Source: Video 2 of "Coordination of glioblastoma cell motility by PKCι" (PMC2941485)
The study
The authors lower PKCι in human glioblastoma cell lines with shRNA, or inhibit it with a pseudosubstrate peptide, and use time-lapse videomicroscopy to examine what the kinase does in these cells.

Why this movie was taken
It shows the knockdown condition, to be compared with a separate movie of control cells expressing an shRNA against GFP. The cells are U87MG human glioblastoma cells transduced with a retrovirus expressing PKCι shRNA and selected in puromycin. They were plated sparsely in complete medium to leave space for migration, and kept at 37°C in 5% CO2. Single panel, phase contrast, 10× objective; there is no fluorescent marker, so grey levels show only phase contrast. Images were taken every 5 min for a stated 20 h; the file holds about 221 distinct frames, many repeated. No clock or scale bar is visible in the first and last frames. It is one representative of three videos.

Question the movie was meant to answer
How do glioblastoma cells with lowered PKCι behave over many hours, in their shape, movement and division?

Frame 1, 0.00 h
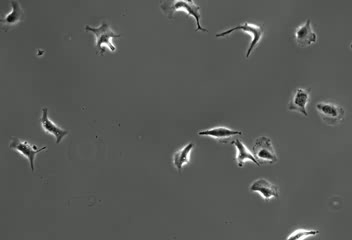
These are U87MG glioblastoma cells, a tumour line lacking the lipid phosphatase PTEN, so PI3-kinase signalling runs high. Such cells normally crawl singly: Rac and Arp2/3 drive actin into a thin lamella at the front, integrin adhesions grip the substrate, and myosin II pulls the body and tail forward. To divide, they let go of most adhesions, round up, split and respread. In other cells PKCι works with Par6 and Cdc42 to set front-rear polarity, and it has also been linked to adhesion turnover, proliferation and survival. Lowering it could therefore disturb direction, protrusion, tail release or division, and the movie can show which of these behaviours occur.

At this moment the knockdown cells are attached, spread and mostly solitary, with ample free substrate. Their shapes are mixed: one cell near the centre is a two-ended spindle, another is bent into an arc with two long processes, several have three or more points, and a few carry a broad, thin lamella beside a thicker, phase-dark cell body. Reduced PKCι thus has not abolished spreading or asymmetry. No cell is clearly rounded for mitosis. Whether the long processes are leading extensions or unreleased tails cannot be told from one frame, and neither can knockdown depth.

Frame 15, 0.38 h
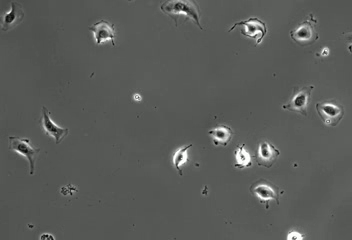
Many of the knockdown cells pull in their processes within about 20 minutes, while several push out new edges around the body. The central spindle loses first one arm, then most of the other, and its three-pointed neighbour contracts into a thick, phase-bright body with short stubs. The arc-shaped cell shortens both arms and ruffles along its outer curve, and the cell at the top edge spreads a broader lamella. The two cells far to the left change much less.

Such near-synchronous retraction suggests a shared trigger, probably RhoA-driven myosin II contraction with loosening adhesions, alongside Rac-driven ruffling. Fresh serum, cooling or handling at the start could provoke it; particles newly drifting in fit disturbed medium. The knockdown was established earlier, so it need not be the cause, though it could affect the response. Mitotic rounding is unlikely: so many cells would not enter together, and several keep stubs and visible nuclei. No cell has divided or clearly travelled.

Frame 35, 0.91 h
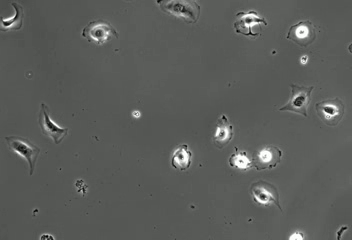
The knockdown cells are shifting from retraction to renewed protrusion, mostly without choosing a single front. The upper-left cell, with stubs at 0.38 h, spreads into an oval skirt of lamella. The smaller spindle-shaped cell just below the central one draws in both tapered ends and becomes a compact oval with dark ruffles around much of its rim. The arc-shaped cell loses its long left arm and also ruffles at several edges. Such folds probably form where Rac-driven actin pushes membrane up faster than new adhesions anchor it.

Two cells gather their bodies into bright domes while keeping a thin attached skirt, so mitotic entry is possible but not shown; contraction of the cell centre fits equally well. Not every cell is symmetric: the former central spindle, compact and knobbed at 0.38 h, now concentrates ruffles at its upper end, and the lowest central cell keeps one tail opposite a broad lamella. The two far-left cells remain nearly still. Recovery from disturbance and weakened polarity from low PKCι both remain possible; no cell divides or travels far.

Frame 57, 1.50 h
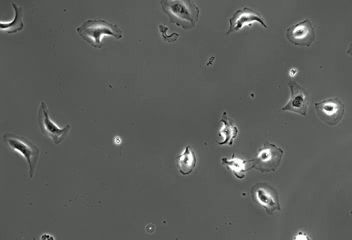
Several knockdown cells are breaking symmetry, turning all-round ruffling into one spread edge opposite a contracted one. The upper-left cell stretches its oval skirt into a broad crescent, its lower margin drawn into a thick, phase-bright concavity. The arc-shaped cell removes its lower struts and re-forms an arc, and the upper central cell also hollows on one side while ruffling on the other. Rac-driven actin probably extends the convex edge while myosin II tightens the concave one. Reduced PKCι therefore still permits asymmetry, though whether it lasts or drives travel is unknown.

In the touching pair, the left cell protrudes away from its partner, leaving thin strands between them, while the partner's lamella widens on its far side. This could be contact repulsion or chance separation. The lowest central cell shortens its tail, so rear retraction works here. Both domed cells flatten without dividing, which weakens the mitotic-entry reading. The far-left cells barely change.

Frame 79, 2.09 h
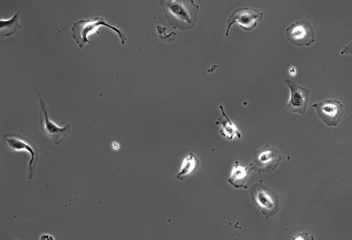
Several knockdown cells are turning their crescents into one broad, ruffling end and one thin tail. The upper-left cell confines its lamella to its left end and advances there slightly, while its right arm thins into a long process with an anchored-looking dark tip. The arc-shaped cell withdraws its right arm, fills in its hollow with lamella and keeps only the left tail. Probably Rac-driven protrusion is becoming localised while remaining adhesions hold the tail as the body is drawn out. Low PKCι thus permits an axis, but it is unstable: the compact oval loses its upper point and builds a dark tip at its lower end, and the upper central cell draws out a thin process while its contracted body keeps ruffling.

In the touching pair, the left cell retracts its outward arm, rounds into a bright dome, then respreads downward without dividing. The strands persist, which weakens the contact-repulsion reading. The far-left cells lengthen or thin their processes slightly; no cell travels far.

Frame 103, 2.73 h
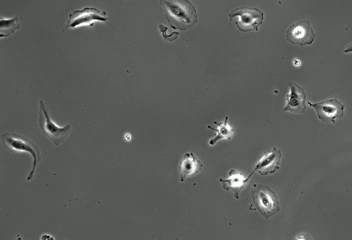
Several knockdown cells can release their tails, but the cells that do so quickly lose or turn their fronts. The upper-left cell reels in its long right arm within about 25 minutes, then a short-lived lower-left leg. It is now a compact crescent ruffling along its upper edge, displaced slightly that way with faint retraction fibres behind. Myosin II pulling and adhesion release probably freed it, but its front has turned from left to up. The arc-shaped cell likewise loses its tail and spreads again, while the compact oval broadens, ruffling opposite its small lower point. The top-edge cell is different: its broad lower lamella is simply kept.

The upper central cell fails to settle on one axis: it shortens its upper process, extends then withdraws one at lower right, and keeps several knobbed arms on the left. Lost polarity cues could explain this, though no control is shown here.

In the touching pair, the right cell elongates away and ruffles at its far side, its link thinning to a taut strand. That revives contact repulsion as a possibility. The far-left cells change little, and no cell divides.

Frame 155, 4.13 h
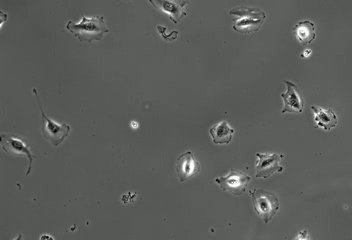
The knockdown cells keep remodelling but mostly return to compact, many-cornered shapes, without a lasting front. The upper-left cell gives up its upward-facing crescent within about half an hour, ruffles all around, then draws out horizontally with many small points and has hardly travelled. The upper central cell pulls in its knobbed arms and respreads as a polygon. Probably Rac-driven edges keep forming at several sites while myosin II tension retracts them; lost PKCι-Par6 cues could contribute, but need a control.

In the touching pair, the link thins and disappears only near the end. The right cell squares up with ruffled corners rather than moving off, so contact repulsion looks weak. Its partner's dome lasts over an hour, then flattens and elongates, undivided.

The far-left cells differ: the upper one's thin process lengthens at its tip while its body barely moves, suggesting active extension rather than only a stretched tail. The lower one's tail thins, then shortens. No cell divides.

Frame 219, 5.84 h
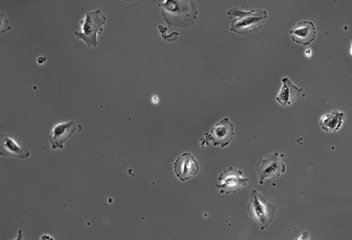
The knockdown cells repeatedly discard one axis and build another, while their bodies hardly travel. The upper-left cell extends lamella below its horizontal body, then also above it, and withdraws its side arms, ending turned by roughly a right angle within about an hour. A lower central cell similarly stretches into a two-pointed spindle, then shortens and ruffles along both flanks. Probably Rac-driven actin restarts along these flanks while myosin II pulls in the old ends; weak polarity cues from low PKCι could explain it, but need the control.

The upper far-left cell protrudes on other sides as its long process thins and vanishes between 5.28 and 5.55 h, leaving a dark tip fragment attached where the end had been. A process that first grew outward thus ends as an anchored tail that the cell gives up instead of following. Its lower neighbour also retracts its tail.

The top-edge cell sustains one broad lamella, so persistent protrusion remains possible. The dome at upper right flattens undivided, and no cell divides.

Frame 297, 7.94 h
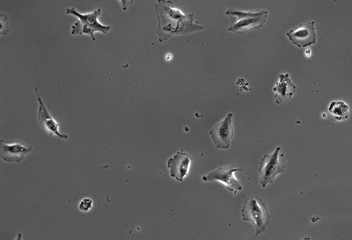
The knockdown cells still swap one axis for another, but the upper far-left cell now extends a process that its body partly follows. It contracts to a stubby form by 6.54 h, turns toward the upper left and sends out a long, thin arm, while the body shifts about its own width that way. Since the tip moves outward from a compact body, this looks like Rac-driven protrusion, unlike its earlier anchored tail. The tip meets a fine attached strand, possibly a remnant that helped guide it.

Others polarise without travelling far. The lower central cell stretches sideways, then withdraws its right tip after nearing a neighbour and leaves a tense concavity, probably through myosin II. The upper-left cell narrows into a star. The top-edge cell's broad lamella divides into separate extensions, weakening its case for persistent protrusion.

At the far right, a granular, knobbly cell contracts further; blebbing or early death is possible. No cell divides.

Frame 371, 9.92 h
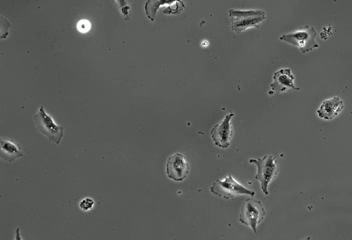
The upper-left cell gives the first strong candidate for mitotic entry. Its arms thin as its body tightens by 8.93 h, the whole cell collapses between 9.01 and 9.06 h, its last knobs are absorbed within about 10 minutes, and it stays a phase-bright sphere, unsplit, to 9.92 h. Such complete rounding, unlike the earlier attached domes, fits adhesion release plus rising cortical myosin II tension and osmotic pressure. Detachment before death remains possible, since neither a chromosome plate nor a furrow is clear; its daughters or their absence will decide.

Other knockdown cells still reverse their axes. The upper far-left cell withdraws its long arm by 8.61 h, regrows it, then retracts again and spreads lamella along its flanks, without net travel. The lower central cell makes its pointed left end broad and ruffling and tapers on the right. By contrast, the top-edge cell withdraws its lower lamella and moves largely out of view, so some translocation persists.

The granular far-right cell respreads into an oval, making my early-death suggestion unlikely.

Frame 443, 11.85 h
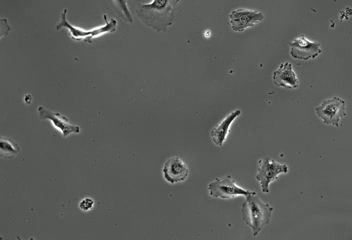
The upper-left cell divides, confirming that its sphere at 9.92 h was mitotic and not dying. At 10.03 h it stretches into a capsule with two dark bars inside, probably chromosome sets separating in anaphase, and by 10.13 h it has pinched into two similar, phase-bright lobes, about 1 h after it rounded. An actomyosin ring presumably closed the furrow, although the ring itself is not visible. The daughters flatten and ruffle from about 10.7 h, then stretch apart into mirror-image arms by 11.85 h. They still meet in a bright, taut middle, so final abscission is unproven. Cells with lowered PKCι, if this one is well depleted, can therefore enter mitosis, cleave and respread; a single event says nothing about division rate.

The upper far-left cell moves its lamella from its lower-left flank to its right, then contracts into a blunt two-ended spindle, another axis change with little travel. The compact central cell stays discoid and ruffled. The top-edge cell spreads a broad lamella back into view, which weakens my earlier case for its sustained translocation.

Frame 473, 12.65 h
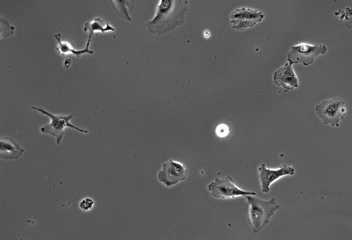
The elongated cell near the centre becomes the second candidate for mitotic entry. Its body narrows by 11.98 h, and by 12.12 h it has collapsed into a phase-bright sphere with a small knob where its upper arm had been. The knob is then absorbed, and the cell stays round and unsplit to 12.65 h. Losing adhesions while cortical myosin II tension rises would explain so fast a change, but detachment before death remains possible until daughters appear.

The first division's daughters pull apart: their thick, bright middle thins to a narrow strand by 12.39 h as their bodies contract at opposite ends. Traction probably stretches this link, which persists, so abscission is still unproven.

The upper far-left cell first lengthens both arms, then fans lamella from its lower-left flank and sprouts an upper-right point, becoming a star with little travel. Rac-driven actin probably restarts along the flanks while the old arms stay anchored, again adding fronts rather than committing to one.

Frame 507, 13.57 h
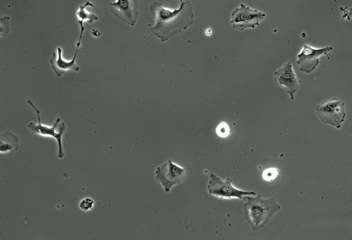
A third knockdown cell, beside the lower touching pair, probably enters mitosis: its three-pointed body collapses into a phase-bright form within about 8 minutes, by 12.95 h, then absorbs most of its knobs and stays ovoid and unsplit. Rapid adhesion release with rising cortical tension would explain this, though daughters must confirm it. The second candidate has now been round for about 1.5 h, longer than the first dividing cell before it split. It becomes slightly pointed only at 13.57 h, which could be early elongation or cortical contraction; a mitotic delay or failure is possible, but one cell cannot link that to PKCι.

The first daughters crawl apart, stretching their strand into a thinner, beaded thread. The bead may be a midbody or merely a membrane swelling; the link still holds. At upper right, two touching cells release their contact after 13.40 h. The upper far-left cell withdraws its right arm, then grows a downward process and a fork, again switching axis without much travel.

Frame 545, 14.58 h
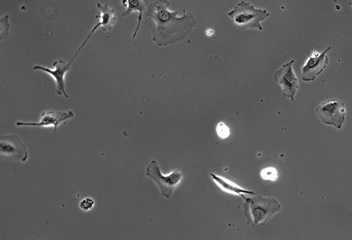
The two rounded knockdown cells stay undivided and begin to bleb, so their mitoses look delayed or troubled. The second candidate, round for about 2.5 h, bulges at one side by 13.91 h, looks briefly two-lobed at 14.08 h, then returns to one body with shifting bulges; that could be a regressed furrow or just large blebs. The third, round for about 1.6 h, repeatedly extends and resorbs a bulge. Probably myosin II pressure pushes membrane off a weakened cortex. Prolonged mitosis and early death both fit, and neither can be attributed to low PKCι from two cells.

The left cell of the lower touching pair collapses into a narrow, phase-bright spindle between 14.42 and 14.58 h, possibly a prelude to rounding. The first daughters move farther apart, yet their stretched thread holds about 4.5 h after cleavage. A sister pair in the control movie also stays threaded for about 3.7 h, so this long link is not clearly a defect. The upper-right pair briefly touches again before separating, and the upper far-left cell retracts two arms to become a sideways spindle, another axis switch.

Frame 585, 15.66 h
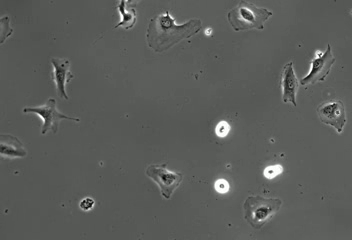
A fourth knockdown cell probably enters mitosis: the left cell of the lower touching pair finishes collapsing into a smooth, phase-bright sphere by 14.77 h, losing visible contact with its partner, and remains unsplit about 0.9 h later. Its calm outline contrasts with the two older rounded cells, so instability is not a general feature of rounding here. The second candidate, round for about 3.5 h, elongates at 14.77-14.93 h, then shortens, bulges and becomes nearly round again without a lasting furrow. The third, round for about 2.7 h, keeps changing shape. Myosin II tension on an uneven cortex probably drives this; failed cytokinesis, mitotic delay and early death remain possible.

The first daughters finally separate: their thread fades and parts by 15.47 h, about 5 h after cleavage, leaving a faint trailing strand. Late abscission or traction-driven rupture would fit. The lower daughter becomes a compact spindle, while the upper far-left cell again adds opposing arms, forming a star without much travel.

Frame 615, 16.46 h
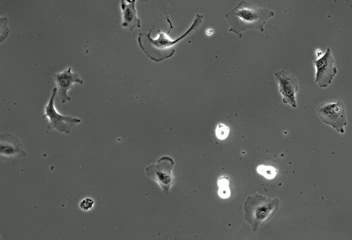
The fourth rounded knockdown cell probably cleaves. Its calm sphere persists to 15.92 h, then by 16.06 h becomes two lobes with a narrow waist and irregular, blebbing ends, about 1.3 h after rounding. An actomyosin ring presumably made the waist, while polar blebs would release pressure. The lobes draw closer and turn upright by 16.46 h without spreading, so furrow regression remains possible.

The other two rounded cells still fail to settle. The second pushes out a knob at 16.19 h and resorbs it by 16.33 h; the third loses its right lobe, elongates, then bulges on the left. Such reversals fit cortical myosin II instability, with delayed mitosis, failed cytokinesis or early death unresolved.

The top-edge cell hollows its broad lamella into a curved front and a long arm, while its body moves downward about its own width: traction toward one surviving front probably drives this real, short translocation. The upper far-left cell instead drops its left arm and bends into an arc, changing axis again.

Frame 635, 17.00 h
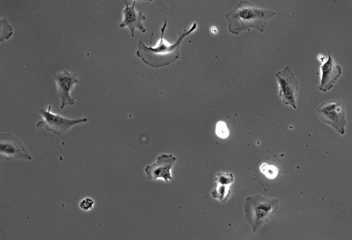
The fourth knockdown cell's two halves are flattening into daughters, so its division now looks genuine and furrow regression is unlikely. Blebbing ends give way to thin, ruffled lamellae at opposite poles, and a dark nuclear region appears in each half by 16.81 h, about 45 minutes after cleavage. Falling cortical tension and Rac-driven actin with new adhesions probably drive this respreading. The daughters still meet at a bright middle, so abscission is unproven.

The second and third rounded cells, round for about 4.9 and 4 h, keep extending and resorbing knobs without a lasting furrow. Two divisions with quick respreading beside them show that low PKCι, if shared, does not force this outcome.

The top-edge cell widens its curved front as its long arm thins and shortens to a knobbed tip: its tail is releasing. The upper far-left cell withdraws its upper arm, mostly after 16.81 h, and lengthens its right one, again exchanging axes.

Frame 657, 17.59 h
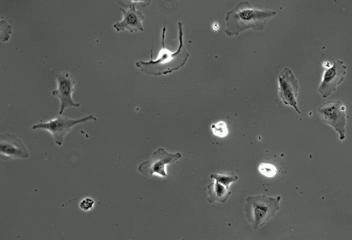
The fourth knockdown cell's daughters continue normal post-mitotic respreading: the upper one flattens into a triangle with a broad outer edge and the lower one widens its ruffled skirt, probably as Rac-driven actin and new adhesions replace mitotic cortical tension. A narrow, bright junction still joins them.

The second rounded cell, now round for about 5.5 h, lengthens into two lobes at 17.29 h, shortens by 17.40 h and blebs again by 17.59 h. Two dark areas recur inside, perhaps separated nuclei or unspread daughters, though bright phase halos make this uncertain. The third loses its knobs and becomes a smoother oval, without a lasting furrow or respreading.

The top-edge cell advances its curved front and body slightly downward. Its right arm forks, loses the outer branch and ends upright, so it detaches at one site while remaining held at another; tail release is incomplete. The upper far-left cell replaces its upper stub with left and downward arms, again changing axis.

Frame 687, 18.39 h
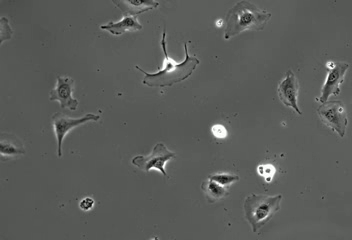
The top-edge cell keeps one front and travels along it. Its convex lamella advances downward, the body follows, and the right arm shortens to about half its length. The middle arm, its tip still anchored, stretches as the body leaves. Rac-driven actin probably extends the rim while myosin II hauls the body against uneven adhesion release. It has now faced the same way for about two hours, so a knockdown cell can sustain a single front and move with it.

The upper far-left cell again exchanges axes: it withdraws its left arm by 17.99 h and lengthens the downward one, becoming a V with little travel.

The second and third rounded cells, round for about 6.3 and 5.4 h, still neither respread nor hold a furrow. The second alternates between oval and knobbed; the third becomes knobbed again by 18.39 h. Sustained cortical contractility without mitotic exit, or slow death, remains likely. The fourth cell's daughters keep flattening, the upper into a spindle, still touching.

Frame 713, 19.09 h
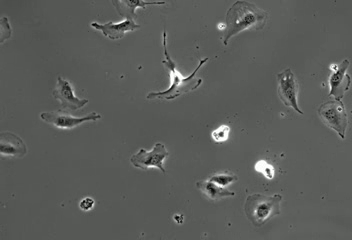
The top-edge cell keeps travelling in the same downward direction, but its single front is breaking up. The body advances about its own width while the broad lamella narrows, its left arm is drawn in by 18.63 h, and the right corner lengthens into a forked arm that absorbs the old stub. The middle arm's tip stays anchored, and by 18.98 h a new ruffle appears at its base, on the rear side. Rac-driven actin is probably restarting behind the body while myosin II still pulls forward, so directional travel may not last.

The upper far-left cell again exchanges axes: its downward arm is gone by about 18.74 h, and a new left end makes it a sideways spindle, with its neighbour's point now close beside it.

The second and third rounded cells, round for about 7 and 6 h, still change shape without respreading. The third ends as two unequal lobes, more probably a large bleb than cleavage. The fourth cell's lower daughter extends a side point, still touching its sister, so abscission remains unproven.

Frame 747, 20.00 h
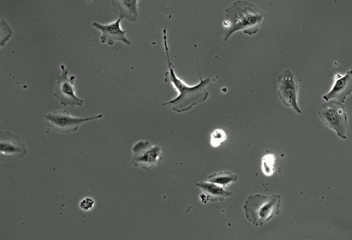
The top-edge cell's front does break, but it heals, and the cell keeps travelling downward. Between 19.20 and 19.41 h the rim divides into two lobes either side of a notch below the body. Its forked right arm collapses between 19.25 and 19.38 h, leaving a thin retraction fibre; the left corner then draws in as lamella fills the notch, so that by 19.6-20.0 h one broad front has returned. Rac-driven actin probably renews this rim while myosin II pulls the body forward. Its rear arm thins but stays anchored, so travel continues despite incomplete tail release.

Others still remodel in place: the compact central cell loses its lower point and ruffles into a disc, while the cell just below the top edge, the upper daughter of the first division, becomes a star.

The second and third rounded cells, round for about 8 and 7 h, remain unresolved. The third becomes a dumbbell at 19.25 h, shortens by 19.38 h, then repeats this, fitting unstable cortical tension or furrow regression; slow death remains possible. The fourth cell's daughters stay spread and touching about 4 h after cleavage. Knockdown cells can thus travel and divide; whether they do so less often needs the control.

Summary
These U87MG cells probably move by pushing out Rac-driven actin lamellae, gripping with adhesions and hauling in the rest with myosin II; the molecules are inferred, since nothing is labelled. From 0.4 h many knockdown cells retracted processes, then ruffled around much of their rims. Cells in the control movie show no such wave in their first hour, whereas cells given the PKCι inhibitor peptide also contract early, so handling alone is a weaker explanation, though separate dishes cannot exclude it. From 1.5 h they broke symmetry into crescents and tailed forms, but most soon replaced one axis with another. The upper far-left cell did this throughout, with little net travel. Tails could be released, as at 2.73 h. The top-edge cell was the exception, following a downward-facing front from about 16 to 20 h despite an anchored rear arm and a brief split of its front at 19.2-19.4 h.

Four cells rounded up. The first, round from 9.06 h, split by 10.13 h, its daughters staying linked until about 15.4 h. The fourth split by about 16.1 h and its daughters respread. The other two, round from about 12.1 and 13.0 h, kept changing shape and had not respread by 20.00 h.

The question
The movie answers partly. Knockdown cells remain spread, ruffle and polarise, but most build several competing edges, or one that is soon replaced, so much remodelling yields little displacement. The ruffled and many-armed cells at 2.73 h, and the upper far-left cell at 11.85, 16.46 and 20.00 h, show this best. Against the control movie, tracked spread cells moved about one third less in 2 h (median) and along less direct paths (net-to-path ratio 0.69 against 0.84), but the ranges overlap and some control cells also barely move. This leans toward weaker directional persistence, fitting the role of Par-aPKC complexes at the front of migrating cells (PMC10457011). Division differs more: two cleavages here, at least eight in the control, where the cells timed best split about 0.7-1.2 h after rounding. The two successful knockdown mitoses took about 1 and 1.4 h, so division can run nearly normally. With one movie per condition and no measure of knockdown in each cell, the link to low PKCι is suggestive only.

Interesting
1. Two cells stayed round on free substrate for about 7-8 h, with shifting bulges and transient two-lobed shapes; I found no such case in the control, where the longest bright rounding, in cells lying against or over neighbours, was about 3-4 h and ended in spreading. This could mean mitotic delay, failed cytokinesis or slow death. I am sure of the rounding, unsure of the cause. Label histone and membrane, add a caspase reporter, and compare with shRNA-resistant PKCι rescue.

2. The first daughters stayed joined by a thinning thread for about 5.3 h after cleavage. A control pair kept a similar thread for about 3.7 h, so long links occur in this line anyway and no defect is shown. Late ESCRT-driven abscission or a bridge broken by traction, both discussed for other cells (PMC9730121), would fit. Image tubulin and ESCRT-III, and time many pairs.

3. The top-edge cell travelled while its rear tip stayed anchored, its front splitting into two lobes and then fusing as a side arm collapsed. Fronts may compete for shared actin regulators or membrane tension; this is a guess from one cell. Test with Rac and RhoA biosensors, labelled paxillin, and local Rac photoactivation, with knockdown level measured per cell.

